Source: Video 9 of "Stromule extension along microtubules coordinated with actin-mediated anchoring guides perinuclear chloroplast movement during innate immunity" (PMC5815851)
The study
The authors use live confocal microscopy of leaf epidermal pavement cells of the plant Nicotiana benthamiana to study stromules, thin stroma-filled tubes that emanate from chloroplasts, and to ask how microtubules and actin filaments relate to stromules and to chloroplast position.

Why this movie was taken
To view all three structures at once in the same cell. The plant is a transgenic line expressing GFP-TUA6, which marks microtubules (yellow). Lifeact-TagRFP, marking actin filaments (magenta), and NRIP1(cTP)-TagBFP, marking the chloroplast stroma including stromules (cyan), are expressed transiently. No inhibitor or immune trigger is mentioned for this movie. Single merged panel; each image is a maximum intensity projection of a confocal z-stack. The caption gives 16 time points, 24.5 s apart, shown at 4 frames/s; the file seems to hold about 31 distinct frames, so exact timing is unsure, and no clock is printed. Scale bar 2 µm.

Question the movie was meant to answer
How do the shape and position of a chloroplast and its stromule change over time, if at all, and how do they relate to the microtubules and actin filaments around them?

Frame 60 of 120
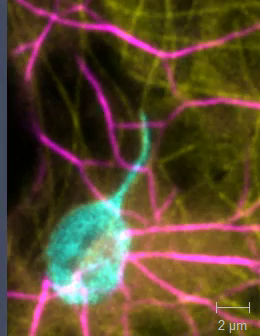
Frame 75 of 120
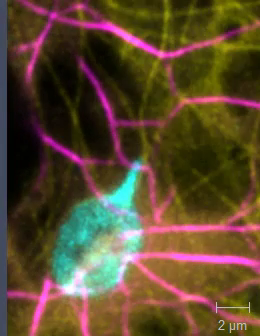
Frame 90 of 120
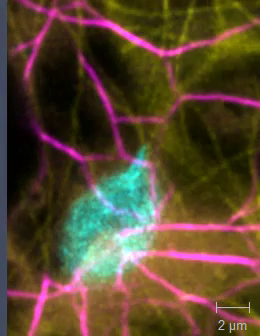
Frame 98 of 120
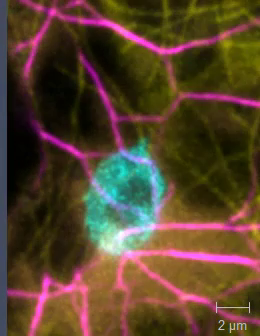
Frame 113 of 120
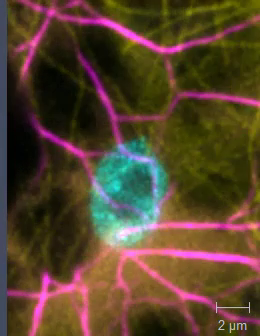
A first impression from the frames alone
The largest advance of the body happens after the long stromule has collapsed. The frames show only modest body movement during much of the time the tube is 5-10 µm long. Nearly 3 µm of travel then occurs in two recorded steps, when only a short cone or stub remains and the rear is leaving actin it had overlapped. The margin is smeared at frame 90 while actin stays sharp, so movement was under way during that z-stack. Inference: towing by a long extended stromule is not sufficient to explain this burst. A short actin-held front, stored membrane tension freed by rear release, actin-myosin on the body, or cytoplasmic flow are all possible.

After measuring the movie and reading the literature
Chloroplast jumps forward after its long tube shortens
In one chloroplast filmed once, the body barely moved while most of its long front tube collapsed to a short cone ending at an actin junction, and it then advanced about 2.6 µm across two images.

What cannot be shown comes first. This is one event in one chloroplast, with no cutting, force or myosin test, and the other movies do not make it a rule.

A chloroplast in a leaf epidermal cell sends a long stroma-filled tube through a net of actin. The observation holds. The file has 16 real images. With drift removed, the body moves 0.2-0.7 µm per image while the tube is long, 0.33 µm as it collapses, and 0.26 and 0.18 µm while a short cone remains. It then moves 1.13 and 1.47 µm and almost stops. Two of 15 intervals hold nearly half of the 5.5 µm net travel, at every threshold tried. The long-tube period is not idle: its first three steps give 1.7 µm.

For three of three cone images the tip sits at an actin junction. The body then moves within 8 degrees of the cone's direction and its front ends near the former tip. The likeliest reading is the last part of an anchored retraction. That the cone pulled is inference: the residual tip also crept on about 1 µm, which suits a drive on the body itself.

Two attractive details weakened on testing. The front-first, rear-second order disappears at a stricter threshold, and 0.75-1 µm of motion smear would explain the larger body outline. Rear actin overlap falls gradually from the first image, and some remains after the front has advanced, so sudden rear release as the trigger is not favoured.

None of five other movies gives a clean repeat. In Video 12 the body moves 1.35-1.55 µm per image with a tube still several µm long. In Video 11, with actin disrupted, the largest clean advance accompanies shortening, but Cp2 also moves fast during extension, and over all steps speed rises with tube length (rho 0.57). That leans toward the first reader's own refutation test, in one chloroplast. In Video 7 a tube shortens to its body without an obvious jump, judged by eye. Videos 8 and 10 gave no usable measurement.

The source paper shows this movie as Fig 8B and says retraction led to body movement. Fig 6D already counts pausing at actin in 82 retraction events, and the text proposes that anchoring restricts the body. Left over is the separation in this event between tube collapse and body travel, which the panels skip. Panel labels do not fit a uniform 24.5 s interval, so no speed is quoted. The finding is real but modest: one more case of a known kind of movement.

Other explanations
Actin-myosin or cp-actin drive on the body, cone carried in front (about 0.25). For: body slides under actin cables; tip advances with the front; cytochalasin D stops movement in Fig 8D. Against: no actin gathering seen at the front, though Lifeact may miss cp-actin.
Cytoplasmic flow or strand shift (about 0.1). For: yellow background and microtubules rearrange. Against: nearby actin cables stay in place after small drift correction; path follows the cone.
Rear release as the trigger (about 0.1). For: all rear overlap is gone at index 13, when the rear moves most. Against: gradual loss beforehand, and overlap of 2.1 µm² remains after the front has moved.
Microtubule pulling on the tip (about 0.05). For: authors draw a microtubule at the tip. Against: signal too weak to follow here.
Front-then-rear stretching is not secure. At the 90 threshold the steps are front +1.74, +0.66 and rear +0.53, +2.27 µm, but at 125 they are front +0.86, +1.60 and rear +1.13, +1.71: the order is lost. A rigid body smeared by 0.75-1 µm during the stack gives area 29.7-30.8 µm², matching the observed 30.2.
Uneven image timing: displacement is safe, speed is not.

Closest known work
PMC5815851 (source, opened): nearest. Same event, retraction then movement; pausing at actin and body anchoring also reported. Left as new: only that, in this one event, most of the tube collapsed before about half of the body travel took place.
PMC5498514 (opened, passages): stromules pulled out of stationary plastids by a moving nucleus; reverse geometry.
PMC10726010 (opened, passages): ER contacts hold stromules, which retract when contact breaks; no body jump.
PMC12086157 (opened, passages): Chara chloroplasts detach from the cortex and are carried by flow; no stromule.
PMC8999904 (opened, passages; review): CHUP1 and actin in epidermal chloroplast movement; no such event.

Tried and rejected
Narrowed: my first draft treated front-first, rear-second advance and rear release as part of the main account. Threshold and smear tests do not support that, so both are now only possibilities.
Edge width did not isolate the smeared frame. Video 8 automatic lengths fell to zero for plainly visible tubes and one track jumped between paired bodies; all its correlations (bottom -0.20, upper-right 0.50, top-middle -0.03) are discarded. Video 12 tracking was clipped or failed after file index 131-138. In Video 11 the step at index 37 spans a missed image and some lengths are under-called where yellow overlaps. Main-movie protrusion length is under-called at crossings for indices 1-3 and the mask also catches a rear spike, so no length-speed correlation was computed. Video 7 was judged by eye on ten frames only.

